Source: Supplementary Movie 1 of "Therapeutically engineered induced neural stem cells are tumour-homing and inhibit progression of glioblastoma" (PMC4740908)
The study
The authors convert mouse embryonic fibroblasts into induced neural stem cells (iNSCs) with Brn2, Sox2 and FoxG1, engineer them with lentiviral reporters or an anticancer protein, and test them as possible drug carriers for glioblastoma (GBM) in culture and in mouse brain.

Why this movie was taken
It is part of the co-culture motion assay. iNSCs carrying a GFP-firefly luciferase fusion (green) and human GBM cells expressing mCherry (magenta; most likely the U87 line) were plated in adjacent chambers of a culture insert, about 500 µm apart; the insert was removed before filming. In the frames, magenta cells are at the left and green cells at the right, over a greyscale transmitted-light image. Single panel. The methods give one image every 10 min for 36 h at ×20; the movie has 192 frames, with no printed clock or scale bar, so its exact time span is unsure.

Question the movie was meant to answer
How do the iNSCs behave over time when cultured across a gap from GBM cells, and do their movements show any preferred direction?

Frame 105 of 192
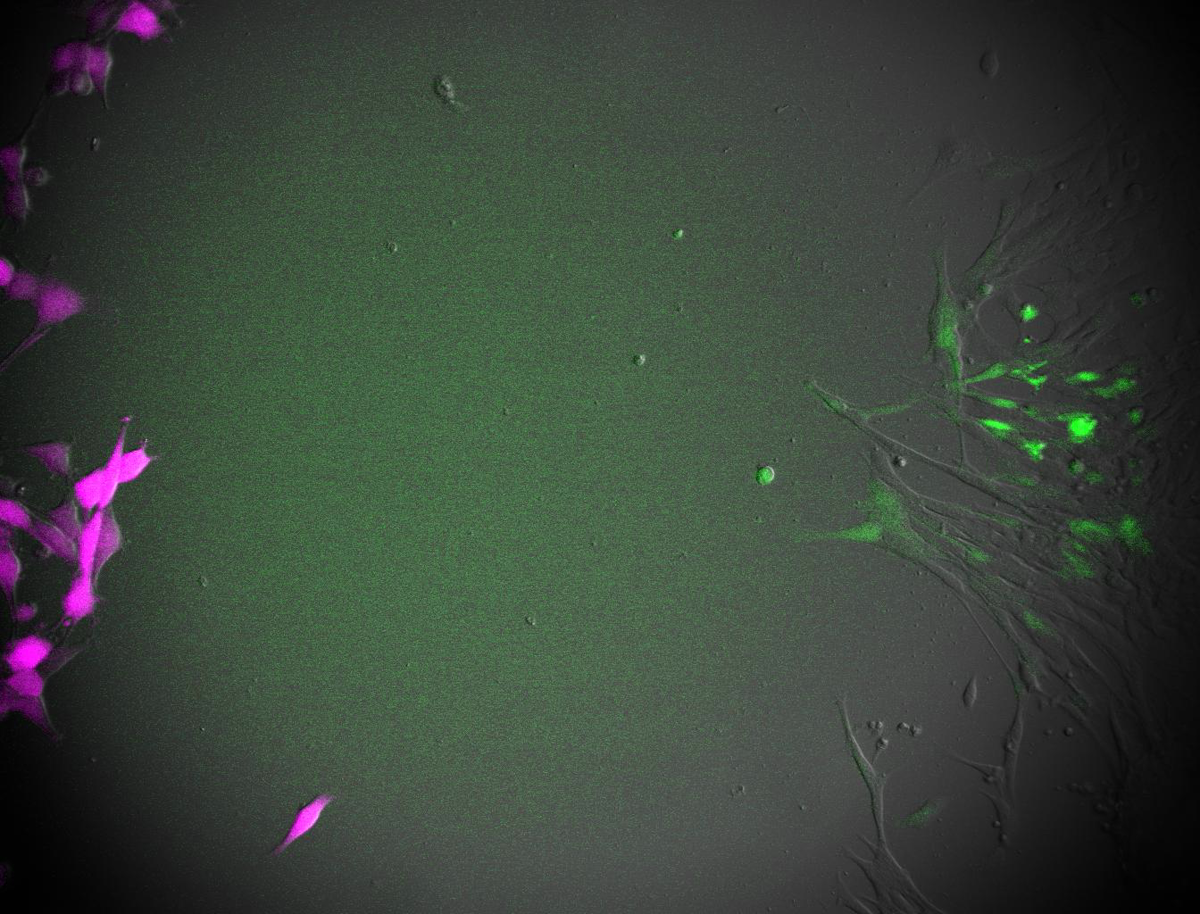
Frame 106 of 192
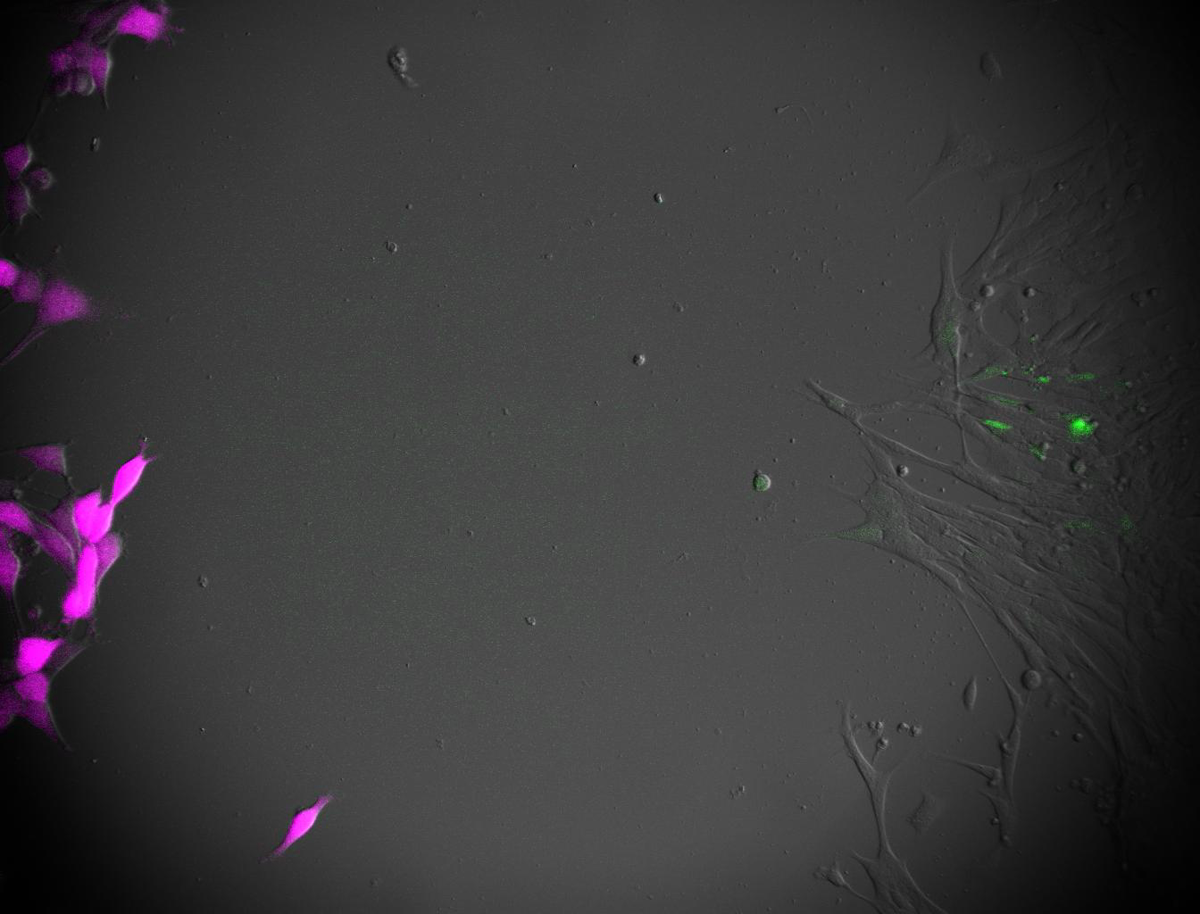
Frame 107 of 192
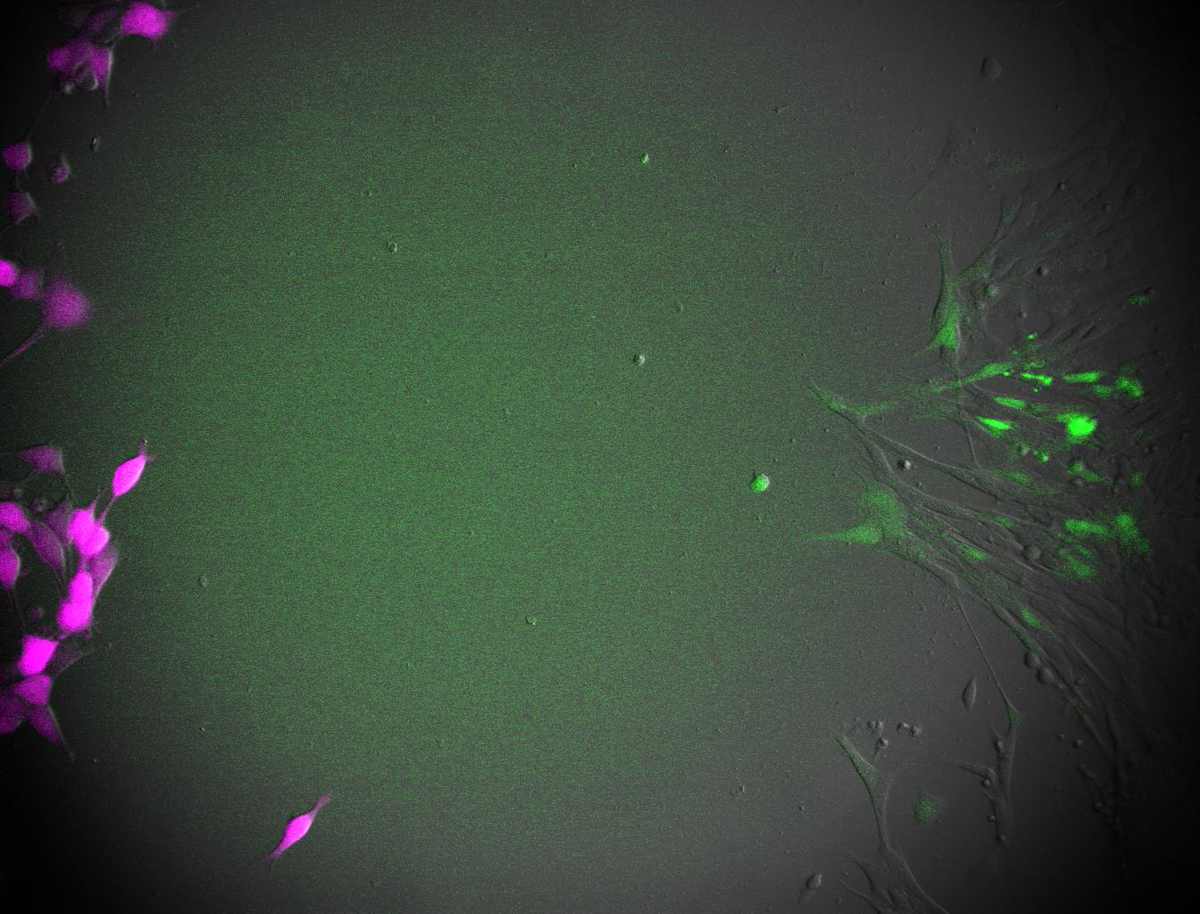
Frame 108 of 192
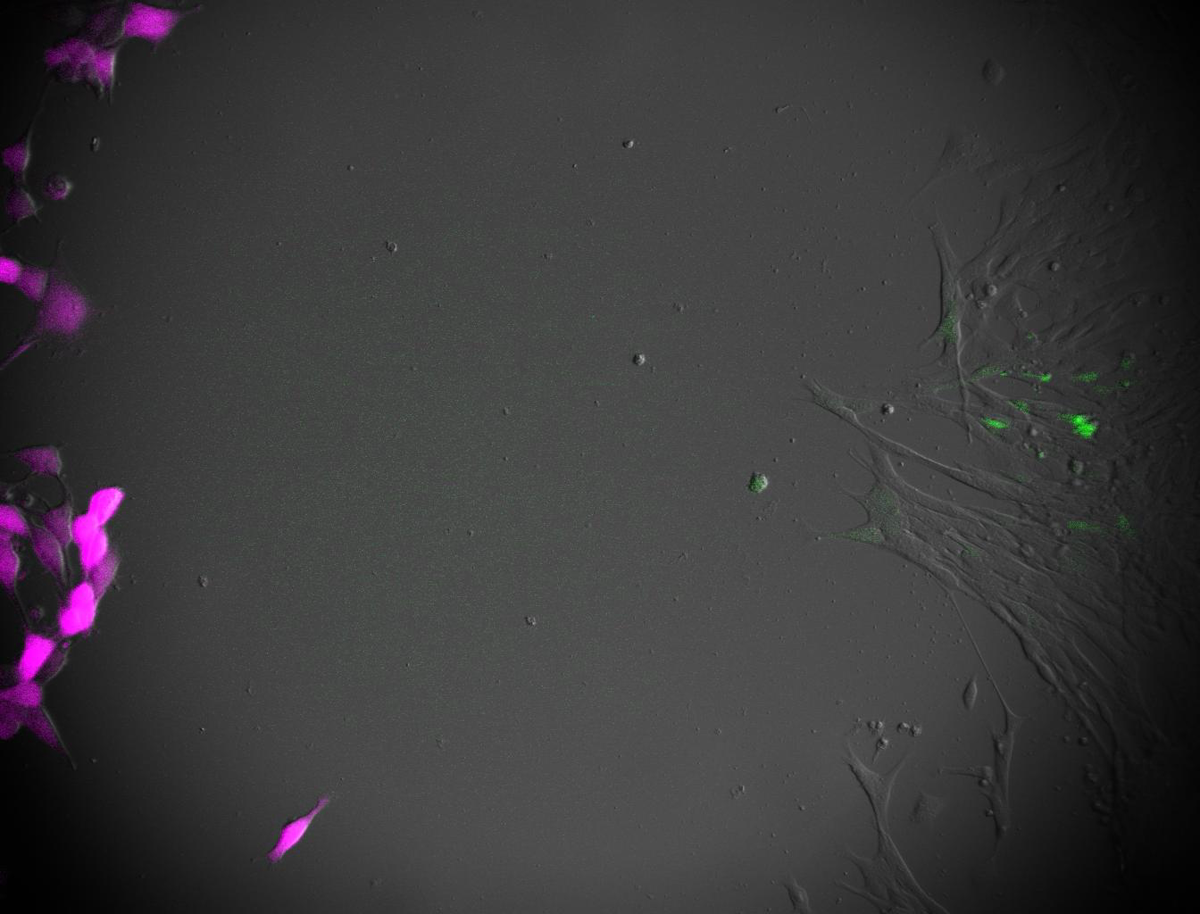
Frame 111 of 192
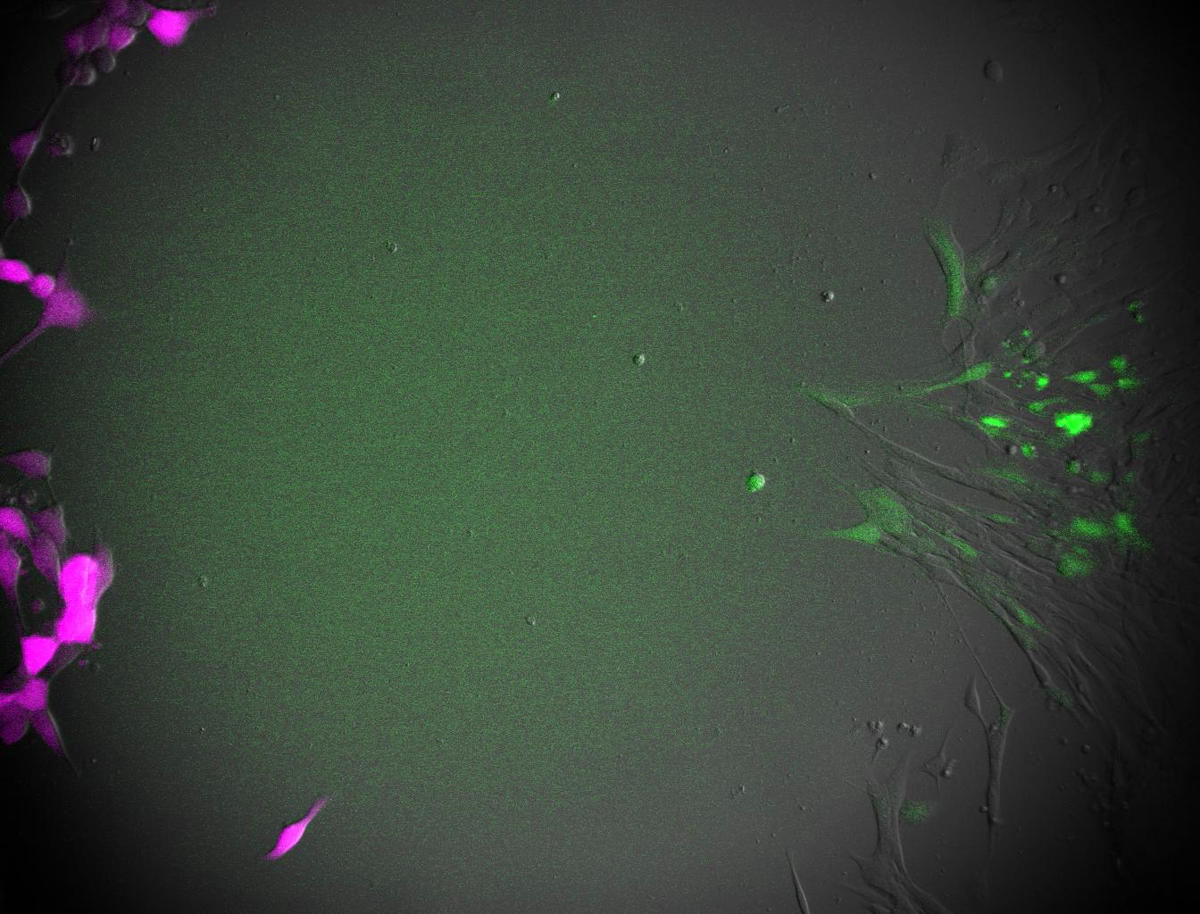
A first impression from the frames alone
Unlabelled debris and round GFP-positive bodies share a net drift toward the tumour side, suggesting a hidden flow or tilt. Seen: an unlabelled clump (about frames 93-106), a tiny GFP-positive body (about 104-117) and two spherical GFP-positive bodies (about 153-192) all move toward the GBM side, mostly also toward the upper field edge, with some changes in heading. Unlabelled debris cannot chemotax, so it acts as an accidental passive control. Inference: convection, evaporation or a tilted dish carries loose material this way. This could create false homing tracks. If bulk medium moves the same way, it would also carry tumour-secreted factors away from the iNSCs, weakening the gradient assumed to attract them. Near-surface and bulk flow may differ, and particle identities between sampled frames are inferred.

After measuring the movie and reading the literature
Loose debris drifts toward the tumour side too
In one film meant to show stem cells homing to brain-tumour cells, all 12 loose bodies that could be followed, including clumps and specks that cannot steer, drifted toward the tumour side, so arriving there is not by itself proof of attraction.

What is untested comes first: no bead film, rotated dish, debris-scored empty-well film or second field is available, so the cause of the drift below is inferred.

Cells that home should move because they sense the tumour; debris cannot. Debris in the same field is thus an accidental control. I followed 12 loose bodies in this one movie, and 12 of 12 ended nearer the tumour side. They were seeded by hand from visible streaks, so this is not a census. The image is steady: a fixed speck stays within one pixel in the frames sampled. Sixty random tracker starts gave no long track. I saw nothing loose in the open gap in the first 77 frames. Then an unlabelled clump crosses from the bottom edge to the upper left, a second follows, specks take similar paths, and two round green bodies reach the tumour colony.

The first reader's upward component holds for 8 of 12. A speck that entered at the top in frame 134 left at lower left in frame 161, and two late bodies also went down. A fixed tilt cannot do this. Size gives a mixed answer: a clump and a speck move equally fast in frames 104-106, but in frames 94-96 the clump is four to five times faster. Late automatic counts are only 20 of 30 and 15 of 25 leftward, with crawling cells and noise mixed in. One rounding green cell moved down while debris rose, and magenta fragments beside the tumour did not visibly stream. Slowly changing flow near the glass is still the best reading; jolts from dish handling and a changing tilt remain open.

This does not show that attached cells move passively. The paper's mean directionality of about 0.41 is below the 0.81-1.00 of the drift segments measured here, which hints that such bodies did not dominate its average, although my segments are shorter. Its two-sided agarose assay is separate evidence for tumour preference. The narrow caution is about arrival: 2 of 2 tracked round green bodies that reached the colony drifted there, the first near 29 h if frames are 10 minutes apart, close to the stated ~28 h. Whether they were scored is unknown. Any effect on the tumour-factor gradient is not measured.

The text passages, Fig. 3 and supplement text I read do not mention drift, and the empty-well control in Methods is not plotted in Fig. 3. Concern about convection in culture dishes is known; this is a new instance of that kind.

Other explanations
1. Repeated jolts from dish handling in the VivaView incubator microscope between frames (about 15%): fits stepwise, changing drift; the frame interval cannot separate it from steady flow. Instrument named in Methods; its dish motion is background knowledge, unchecked.
2. Dish tilt (about 12%): fits a shared heading and the faster large clumps in f78-96; a fixed tilt fails on R and K moving down and on B and E being equally fast in f104-106. A tilt that changes with time is not excluded.
3. Selection as the main cause (about 5%): bodies shed at the right can only cross leftward, and seeds were visible streaks. But A and B enter from below, R from the top, and L was already in the tumour half.
4. Active motility of the green bodies only (about 2% for the whole set): cannot move the clumps and specks; for S1 and S2 individually it is not excluded, since S2 paused before moving.
5. Camera drift or false linking (about 1%): fixed speck and 0 of 60 random seeds speak against it.

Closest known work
Nearest paper opened: PMC10154202 (passage on convection). It tested with a dye droplet whether convection moves secreted factors in culture and concluded diffusion alone sufficed. Same concern, opposite outcome; no particles and no homing assay. What is left as new: a particle record, in one published homing film, of non-steering bodies sharing the direction scored as homing.
Not opened, abstracts only: PMC7983807 (dish motion drives secondary flow that redistributes cells at seeding); PMC7231302 (flow-free chemotaxis chambers); PMC3526591 (gel chemotaxis chamber).
The search matches titles and abstracts, so absence in print is weakly tested.

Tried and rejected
Automatic linking of faint detections gave mostly noise chains in all directions. Tumour-side puncta linking joined texture inside the colony; by eye, magenta fragments there stay near their parent cells and do not visibly stream, so they neither support nor clearly contradict drift. The nearest-blob track of S2 jumped to an attached cell; raw detections were used. Movie 4 projection gave no usable drift. A check printed nothing. Attached-cell headings were not measured against drift. My earlier statement that speed does not depend on size was too strong: f94-96 contradicts it.

